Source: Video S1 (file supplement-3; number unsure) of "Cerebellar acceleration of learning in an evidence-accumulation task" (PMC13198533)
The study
The authors train head-fixed mice to count air puffs on the left and right whiskers and lick towards the side with more puffs. They test how cerebellar Purkinje cells, especially in the region crus I, contribute to learning and doing this task.

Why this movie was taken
It appears to be an example of the two-photon imaging through a cranial window over the left posterior hemispheric cerebellum in awake mice doing the task. The mouse is most likely Pcp2-Cre × Ai148, with the calcium sensor GCaMP6f in Purkinje cells (greyscale, brighter when calcium rises). The structures analysed are Purkinje cell dendrites; their brief calcium transients are taken as putative complex spikes. Single panel, no labels, clock or scale bar in the frames seen. Imaging was at 28 Hz, but playback speed is not stated. Whether the frames are motion corrected is not stated.

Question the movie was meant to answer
When, where and in which dendrites does the calcium signal change during the task?

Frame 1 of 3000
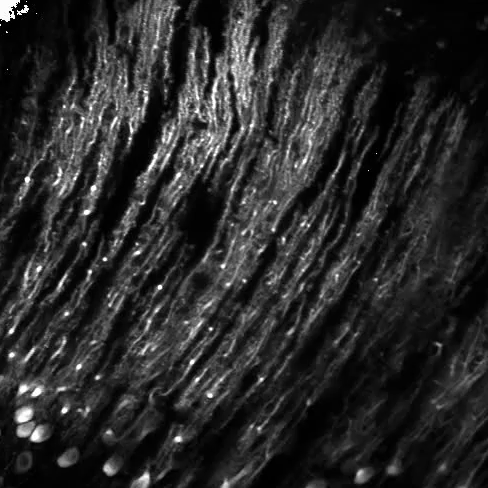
Purkinje cells, the sole output neurons of the cerebellar cortex, fill this field. Each spreads its dendrites in a thin parasagittal sheet, so a plane cut across the molecular layer shows them as narrow parallel strips. The plane is probably tilted or the folium curved, because rounded cell bodies of the Purkinje layer appear along one edge while dendrites occupy the rest. One soma is a ring around a dim nucleus, as expected for a sensor largely kept out of the nucleus. Dark gaps between strips probably hold blood vessels and unlabelled interneurons, glia and axons.

From other work, each adult Purkinje cell typically receives one climbing fibre from the inferior olive. Its discharge, about once a second, triggers a complex spike and opens voltage-gated calcium channels across the dendrites. GCaMP6f reports this as a brief flash; simple spikes contribute little dendritic signal. Olivary neurons are electrically coupled, so neighbouring dendrites can flash together. The experiment asks which dendrites do so as the mouse counts puffs and chooses a lick direction.

For now, the dendrites show fine structure at uneven brightness, with compact bright spots and bright somata. One frame cannot separate sensor expression, depth and resting calcium from activity, so no complex spike can yet be identified.

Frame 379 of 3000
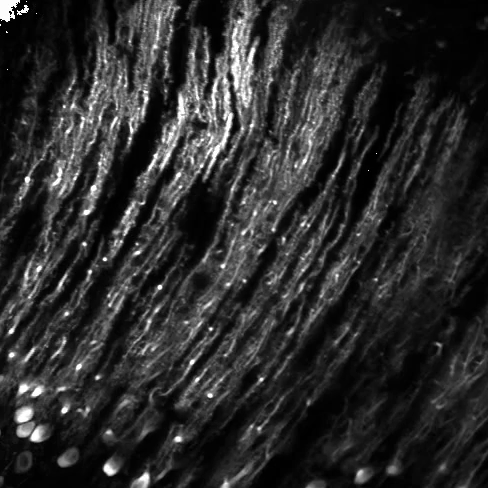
Purkinje cells fire brief calcium transients throughout this stretch, singly and in three broad volleys, probably complex spikes driven by their climbing fibres. Near frame 106 about half the dendritic stretches on the far side of the central band fire together while those around the long dark gap stay quiet. Near 136 the pattern reverses: strips on both sides of the long gap fire and the far side is silent. Near 176 a mixed group fires, led by a slim strip beside the large dark gap. Each volley takes in about a fifth of the field, more than independent firing would give, so shared climbing-fibre drive is likely. In the current frame strips beside the narrow gap and the large gap flash, without a wider volley.

Each flash fills a long stretch of one strip and stops sharply at its edge, as expected when a climbing fibre depolarises a whole dendritic tree; parallel-fibre input alone would more likely give small patches. Volleys that stay on one side fit parasagittal zones fed by coupled olivary neurons. No puff or lick is marked.

Several somata brighten by about 15 to 30% from around frame 126 and stay raised for tens of frames, far longer than a dendritic flash. Structures hold position and focus, so calcium probably rises in these cell bodies, perhaps from faster simple-spike firing, which in other work invades the dendrites only weakly (PMC6107665). The compact spots mostly stay steady.

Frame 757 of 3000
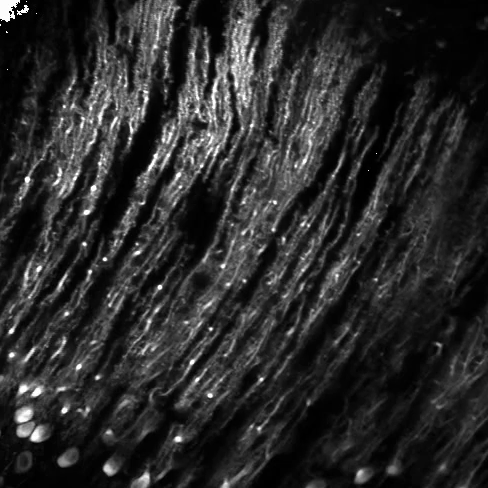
Purkinje dendrites fire two more broad volleys and then become sparsely active. Near frame 416 dendrites of the central band and its far side fire together while those around the long gap take no part; some ten frames later a second volley scatters across both regions. Each takes in about a quarter of the field, more than independent firing would give. The strip along the large dark gap fires again near 486 and 541, so one cell receives repeated climbing-fibre discharges. By the current frame firing has thinned to one of its lowest levels, with single strips still flashing.

Clearance is fast: after an isolated flash about 40% of the signal remains five frames later and about 15% after ten. If frames run at the 28 Hz acquisition rate, that is a half-time near 0.13 s, plausible for GCaMP6f. From other work, calbindin and parvalbumin buffer Purkinje calcium, pumps and exchangers remove it, and the sensor's unbinding adds its own delay.

The volleys favour climbing fibres recruited by region, through olivary coupling or common input. Several somata are raised near the start, by up to about a third, and sink to rest by about frame 620, much more slowly than any dendritic flash. That fits a gradual fall in simple-spike firing, though the spikes were not recorded.

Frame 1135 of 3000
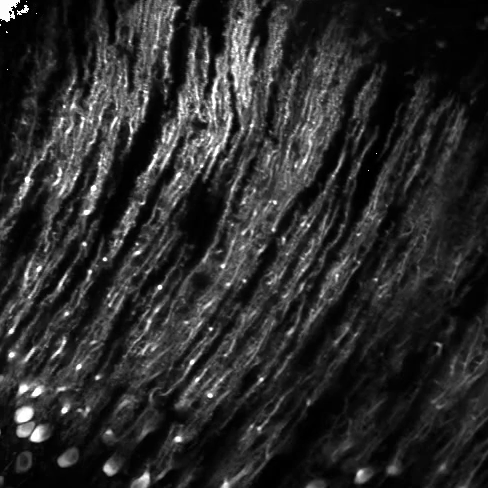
Purkinje dendrites fire in regional volleys that alternate between the two sides of the field. Near frame 866 a group on the far side of the central band fires; near 901 and again at 936 strips around the long dark gap fire together, about half of that region at 936, with little from the far side. Near 1101 the central band takes the lead: several parallel dendrites flash along most of their length, joined by a strip at the long gap. Between these, single strips keep firing, including the slim one beside the large gap. By the current frame the band is quiet, with modest rises across the long gap and near the narrow gap.

This alternation suggests separate sets of climbing fibres, each probably sharing olivary coupling or input, rather than excitation spreading between adjacent Purkinje cells. In other work, Crus I complex spikes are organised in such parasagittal stripes (PMC7773552). A puff or lick could drive any volley, but neither is marked. Fine structure stays equally sharp, so focus change does not explain them.

Somata are at rest until about frame 880, then several rise by 10 to 20% and some stay raised to the current frame. This outlasts many dendritic flashes, so it probably reports a slower change in firing rather than individual complex spikes.

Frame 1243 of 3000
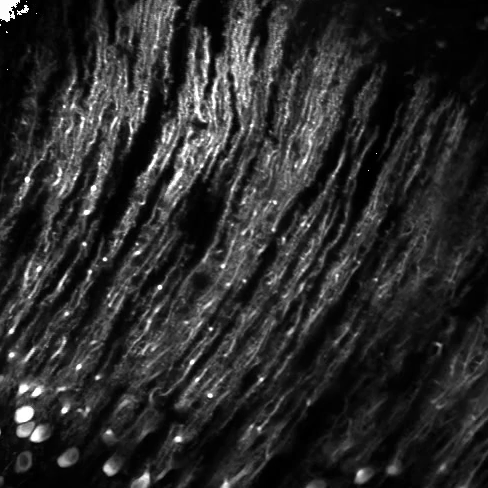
Purkinje dendrites keep firing in a changing sequence, and the interval ends with a strong event in one narrow strip. Two neighbouring strips on the outer side of the long dark gap fire near frame 1176, with weaker activity on the far side. Near 1211 to 1216 a group on the far side and in the lower central band brightens, about a quarter of the far-side stretches, while the long-gap region contributes little. Then the strip along the upper side of the large dark gap flashes, from its slender upper branches to its end beside the gap, while its neighbours barely change.

The last, confined flash fits a complex spike in a single Purkinje cell. Its sharp lower end probably marks where the dendrite leaves the plane, not where calcium stops. The far-side group again fits regional recruitment by climbing fibres, and fine structure stays sharp, so no focus shift is needed to explain it.

Two somata, one of the bright cluster and the dim ring, climb together to about 30% above rest by the current frame, while others change less. Such a cell-specific, slow rise argues against a movement of the whole plane and probably reflects sustained somatic firing. No task event is marked.

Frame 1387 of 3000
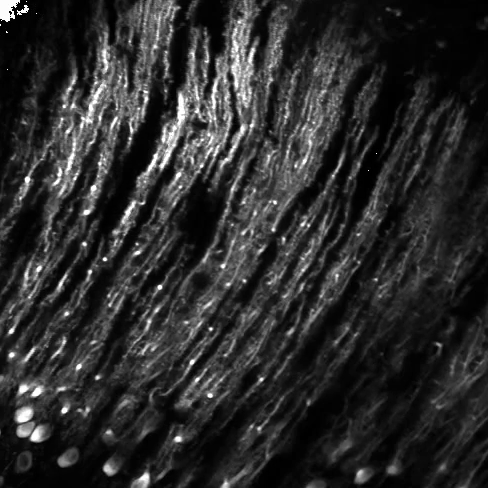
Purkinje dendrites fire in several small, dispersed groups, the last of them around the long dark gap. Near frame 1266 strips on the outer side of the long gap and in the central band brighten; near 1296 others fire on both sides of the field. The strip above the large gap fires near 1331 and 1341, so one cell probably receives successive climbing-fibre discharges. In the current frame the strip bordering the long gap lights along much of its length, with another across that gap and a short segment on the opposite side.

Dendrites between them stay near baseline and fine structure stays in place, so movement is unlikely. About a fifth of the long-gap region takes part, a number that independent firing could also produce at some moment in so long a recording. Shared olivary drive is possible, but this coincidence does not demand it. The recently active strip above the large gap does not join strongly, so partners vary.

The two somata that were raised by about 30% fall to rest over the first half of the interval, while dendritic firing continues at its usual rate. Their slow calcium therefore does not simply follow the number of dendritic flashes; falling simple-spike firing is one likely cause.

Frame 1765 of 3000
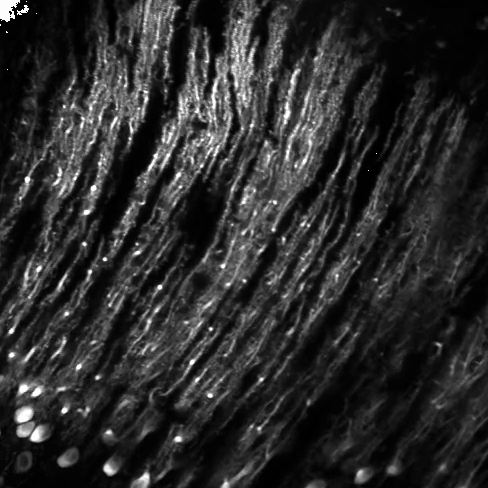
The Purkinje dendrites around the long dark gap clear their calcium, and firing then passes between regions in three grouped events. Near frame 1486 strips on the outer side of the long gap fire together. Near 1506 those between the long and large gaps, with stretches below, take over. Single strips fire in between, until near 1756 about a third of the far-side stretches light together while the central band is largely quiet. Ten frames later, in the current frame, slim neighbouring strips in the central band flash instead, with patches further down that may continue the same dendrites.

The regional changes fit separate climbing-fibre groups sharing olivary coupling or input. The central-band strips firing just after the far-side event could be a delayed response to the same drive or an independent discharge. Surrounding branches hold steady, which argues against movement, and whether a puff or lick recruited any group cannot be told.

Several somata rise again from about frame 1490, by 10 to 30%, at different rates, and some remain raised in the current frame. Their shared start but different time courses suggest a common change in input acting on cells that fire differently.

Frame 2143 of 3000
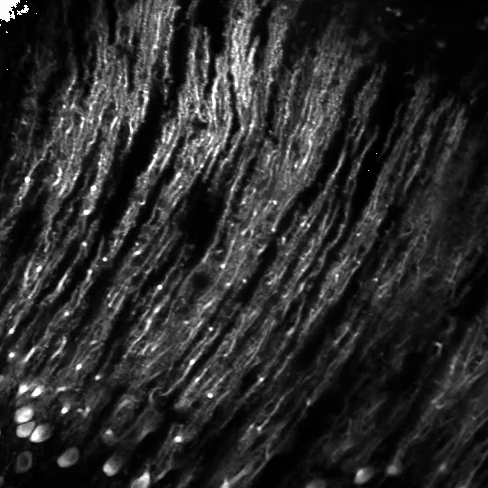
Purkinje dendrites fire mostly in small changing groups here, then much of the field quietens before activity resumes. Near frame 1796 strips on both sides of the long dark gap brighten with others in the central band; near 1819 the strip above the large gap flashes, and near 1981 several neighbours in the central band do so without it. The strongest event comes near 2056, when strips flanking the narrow dark gap and continuing above the large gap fire together while most other dendrites stay quiet. It is nearly gone ten frames later, as expected of transients rather than a lasting calcium rise.

Firing then reaches one of its lowest levels near frame 2090, about half the usual share of dendrites newly active, though it never stops completely. In the current frame only modest rises appear in scattered strips. None of these groups is wide enough to rule out chance, so coupled olivary neurons are possible but not required.

The raised somata sink slowly to rest, most by about frame 1950, and most remain near rest to the end. Dendritic flashes continue meanwhile, so somatic calcium again changes on a slower course, probably with simple-spike rate or general state. No task phase is marked.

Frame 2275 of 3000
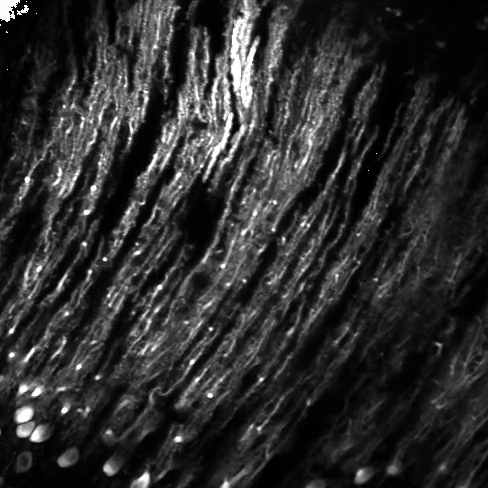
Purkinje dendrites become busier and lead up to a strong calcium event in two neighbouring stretches. Near frame 2221 over a quarter of the far-side stretches fire together; near 2237 long strips in the central band follow. At 2271 about a quarter of the whole field fires, mainly between the long dark gap and the central band. Only five frames later the broad strip beside the narrow gap and the slim strip running down to the large gap flash intensely, so the pair belongs to a continuing burst of activity rather than breaking a silence.

The flash keeps sharp edges while adjacent branches hold steady, so climbing-fibre complex spikes fit better than movement. These two stretches have so far fired together more than twice as often as independent firing predicts, yet most of their events are separate. They are therefore probably two cells whose climbing fibres share olivary coupling or input, rather than one tilted tree. The size could reflect longer climbing-fibre bursts or closely spaced spikes summing in GCaMP6f; saturated brightness in part of the broad strip limits comparison.

Several somata leave their resting level from about frame 2230, one by nearly 30%, as dendritic activity increases. A common change in input or state could raise both, but no puff or lick is marked.

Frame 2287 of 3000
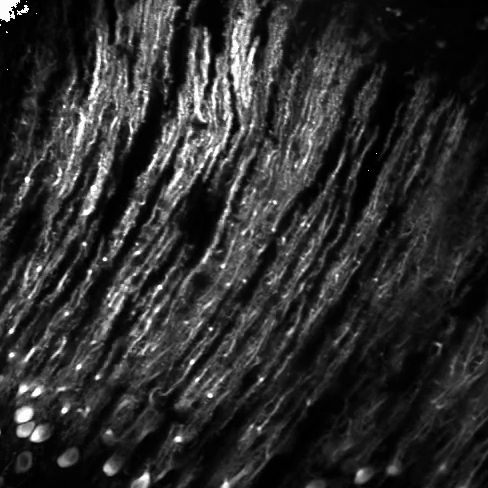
Many Purkinje dendrites now fire almost together, in the most widespread shared calcium event so far. The slim member of the earlier pair falls first, to about a third of its peak, as one discharge would. Part of the broad strip instead brightens slightly further before falling, so either its climbing fibre fires again or a neighbouring cell within that strip fires late; slower clearance is not needed. Then strips across the long dark gap brighten along their lengths, with others between the two gaps, a strip beside the large gap and a stretch further down. About half the traced stretches around the long gap join, but very few on the far side of the central band.

Branches and somata keep their positions, so movement is unlikely. The regional pattern fits a climbing-fibre volley, probably from coupled olivary neurons sharing a drive such as a puff or lick, though neither is marked. It resembles the volleys around the long gap near frames 136 and 936, which supports a recurring parasagittal group like the stripes described in Crus I (PMC7773552).

The earlier pair also rises modestly again after its decay, so its cells do not sit out this volley as refractory olivary input would predict.

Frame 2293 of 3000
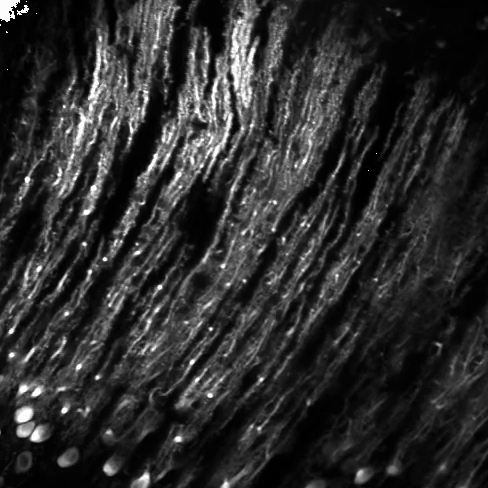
The Purkinje dendrites that fired in the regional volley now begin to clear their calcium, but not in step. Five frames after the peak, strips between the two gaps, beside the large gap and further down have lost more than half their signal, as expected after one climbing-fibre discharge. The upper stretch of the strip across the long dark gap instead stays at its peak, and about a third of the dendrites in the volley gain new calcium rather than simply decaying. Signal averaged over all traced dendrites therefore remains at about 70% of its peak, where one synchronous discharge would leave about 40%.

The volley is probably spread over several frames, with late cells or second discharges following the first. In other work, GCaMP6f decay in these dendrites is modelled with a time constant of about 300 ms (PMC10531405). The isolated transients here would decay somewhat faster if frames run at 28 Hz, so slow sensor kinetics alone would not hold some strips up while their neighbours fall.

The compact spots stay bright as their strips dim around them, which supports reading them as sensor content or steady calcium. Fine branches hold position, so this is not a focus shift.

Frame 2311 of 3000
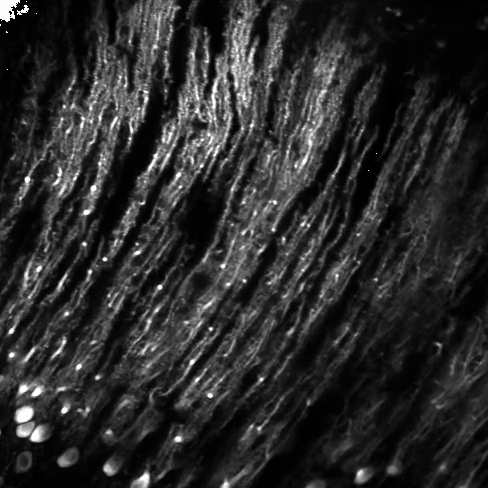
As the volley around the long dark gap clears, Purkinje dendrites outside its main territory fire in turn. The strip across the long gap and the broad strip beside the narrow gap sink towards their neighbours. A short stretch in the lower central band near the somata rises sharply a few frames after the volley and then falls, with weaker activity on the far side. Then one strip in the upper central band, at baseline five frames earlier, flashes along its length, with a softer rise further down the band. By the current frame it has lost much of its signal but stays above its surroundings.

These abrupt rises and slower falls fit climbing-fibre complex spikes followed by calcium clearance and sensor unbinding. The lower rise beneath the upper-band strip may belong to the same tilted tree or to a co-active neighbour. Both sites lie outside the region most engaged by the volley, so their olivary inputs probably fired independently, though delayed responses to the same drive are possible. Adjacent branches and somata hold steady over this short interval, and the volley does not recur.

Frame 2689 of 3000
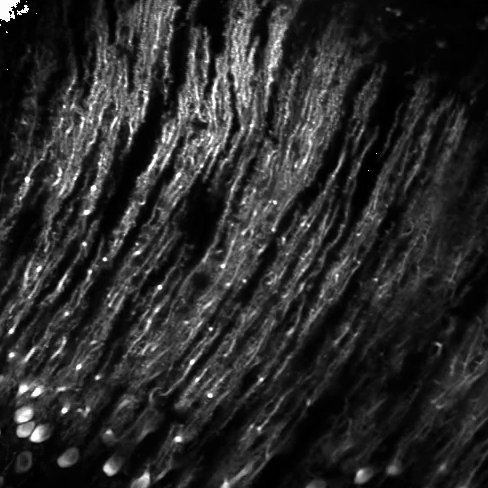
Purkinje cells that mostly sat out the shared volley now fire, some of them in volleys of their own. Near frame 2321 about a third of the far-side stretches brighten together with dendrites in the lower field; near 2396 strips around the long dark gap form the larger share; near 2541 a far-side and lower-band group follows. Between these, single strips fire. The one close to the central band's upper end does so repeatedly, near 2396, 2446 and 2527, and is raised again in the current frame, so this is a new transient rather than slow clearance.

The far-side cells clearly can produce transients, so their weak part in the previous volley reflects selective climbing-fibre recruitment rather than poor sensor expression. Volleys on either side of the field fit separate olivary groups. Fine structure stays equally sharp throughout, so these changes do not come from focus.

Somatic calcium follows a slower course. Several somata climb to 20 to 27% above rest near frame 2440, return close to rest by 2520, and rise briefly again near 2541; most are low in the current frame. Sustained simple-spike firing is a likely cause, but it was not recorded, and no puff or lick is marked.

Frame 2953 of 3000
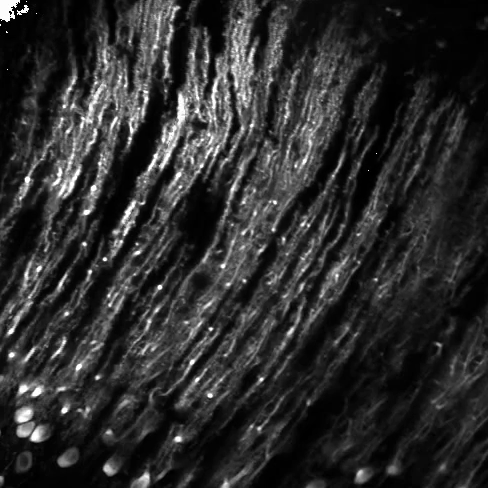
Purkinje dendrites around the long dark gap fire together again, after smaller shared events in the same region. Near frame 2716 a strip bordering the gap lights strongly with others on both sides and in the upper central band, about a fifth of the field. Near 2783 the long-gap region fires again as a group, and near 2917 separated slim strips flash. Single transients continue between these moments, so the field is never wholly quiet.

In the current frame a strip bordering the long gap lights strongly, joined by dendrites across that gap, the slim strip beside the large gap and a stretch further down. About four in ten stretches around the long gap take part, and about a quarter of the whole field, more than independent firing would give. Most far-side dendrites do not join, most somata stay near rest and fine structure holds position, so movement is unlikely.

This set resembles the volleys near frames 136, 936 and 2287 in layout, though its strongest strips differ. That favours a recurring group of climbing fibres, probably sharing olivary coupling or input, with flexible membership. Without zebrin staining or a marked puff or lick, neither its anatomical zone nor its cause can be assigned.

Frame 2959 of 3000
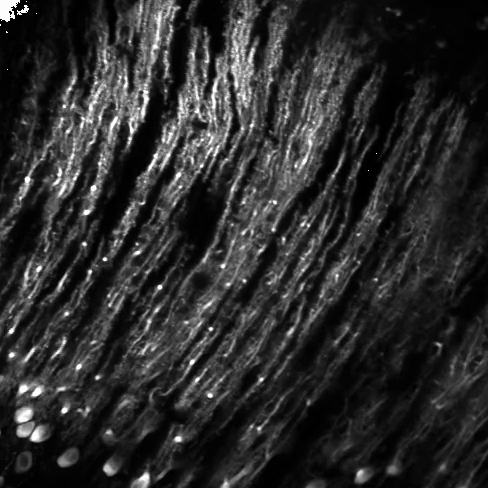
The Purkinje dendrites of this volley start to clear their calcium, but not all in step. The strip bordering the long dark gap has lost much of its signal soon after the peak and sinks towards its neighbours, and the short segment across the gap falls with it. The slim strip beside the large dark gap instead brightens a little further before dimming, so its climbing fibre probably fired slightly later.

A strip lining the opposite side of the long gap has meanwhile risen along its upper length, as its cross-gap partner sinks. About four in ten stretches around the gap gain new calcium in this second wave, as many as in the first. Fine branches and somata hold position, so new complex spikes fit better than movement. This staggering suggests that the group is recruited loosely, over several frames, rather than in a single synchronous volley. Delayed olivary firing to a shared drive or independent discharge could each explain the late members, and no puff or lick is marked.

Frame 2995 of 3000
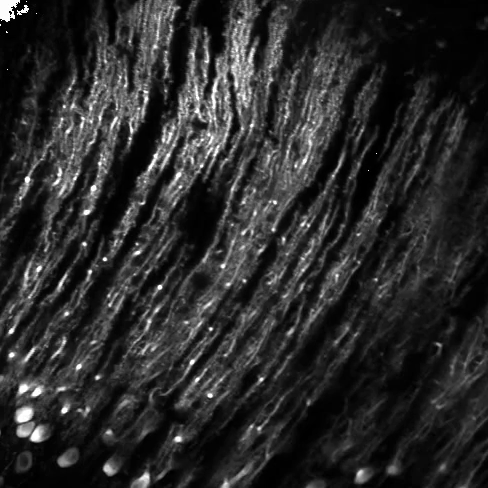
The dendrites around the long dark gap fire in a further staggered wave, then fall quiet as the movie nears its end. Near frame 2966 about a third of the stretches there fire again: a strip bordering the gap flashes in an upper segment and a lower stretch, with several slim strips on the opposite side. Those on that opposite side brighten further near 2971 as the others decay. Near 2981 a few dendrites in the central band, including its upper end, flash with little from the long-gap region. By the final frame sampled nearly all have cleared.

The alternation across the gap supports loose, sequential recruitment of this local group by its climbing fibres, perhaps through coupled olivary neurons, although independent firing remains possible. Bright stretches within one strip could be a single tilted tree crossing the plane or two co-active cells. Fine branches hold position, so movement is unlikely.

While the dendrites return to rest, several clustered somata brighten by about 10%. This looks like the beginning of another of their slow rises, again out of step with the dendritic flashes. No puff or lick is marked, so these last events cannot be assigned to counting, choice or spontaneous firing.

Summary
Each Purkinje cell spreads its dendrites in a thin sheet. From other work, one climbing fibre from the inferior olive drives complex spikes that admit calcium across the dendritic tree, and clearance then returns GCaMP6f signal to baseline. Most dendritic events here follow that pattern: brief flashes confined to single strips, with neighbouring branches steady. After an isolated flash about 40% of the signal remains five frames later. All 600 frames sampled differ, so the file probably runs close to one acquired image per frame; at 28 Hz it would last about 107 s and the calcium half-time would be about 0.13 s. Playback speed remains unconfirmed.

Firing continues throughout, at a detected median of roughly 1 to 2 transients per 100 frames in each dendritic stretch. At 28 Hz this is about 0.4 to 0.6 per second, at the low end of the 0.4 to 1.4 Hz seen elsewhere (PMC4158287). Volleys larger than independent firing would give punctuate it. Some favour the region around the long dark gap (136, 936, 2286, 2951), others the far side of the central band (106, 416, 1756) and others the central area (1101, 2271). The widest, at 2286, takes in about 28% of the field. Some volleys last several frames, with late members (2291, 2956, 2966). Coupled olivary neurons probably explain the grouping, but the olive was not recorded. Somata also show slow rises of about 10 to 35% lasting tens to hundreds of frames.

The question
The movie answers this partly. It shows where and in which dendrites calcium changes: single strips (1243, 2306), pairs (2275) and regional groups. Dendrites close together across their long axis are co-active more often than distant ones, and the association fades with distance, as expected of parasagittal organisation. It shows when in frame numbers, with real time depending on the playback speed. It does not answer the task part: no puff, lick, choice or trial is marked, so no transient can be linked to counting or deciding. Complex spikes are inferred from confined, brief flashes, and one cell may contribute several strips.

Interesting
1. Volleys recur on one side of the field while the other stays nearly silent: near 136 and 2286 about half the stretches around the long gap fire but only about 5% on the far side, and near 106 the reverse. This could reflect separate olivary clusters projecting to neighbouring zones. Confidence is high for the regional split, low for mechanism. Test: align volleys to puffs and licks, with zebrin staining or olivary tracing.

2. The neighbouring stretches that flash at 2275 fire together about three times as often as independence predicts across the movie (16 shared events, about 5 expected), yet each fires mostly alone. They are probably two cells with coupled inputs, although mixed signals from adjoining strips could add to the match. Confidence is moderate. Test: reconstruct both trees and record their climbing-fibre responses.

3. Many somata rise slowly, several beginning near frames 126, 880, 1490 and 2240, with different time courses and quiet periods between (about 620 to 880 and 1950 to 2200). Stable position and sharpness argue against focus drift. They could report simple-spike rate, arousal or a shared change in input. Confidence is high that the signal changes, low for the cause. Test: somatic recording with imaging, alongside movement and pupil.

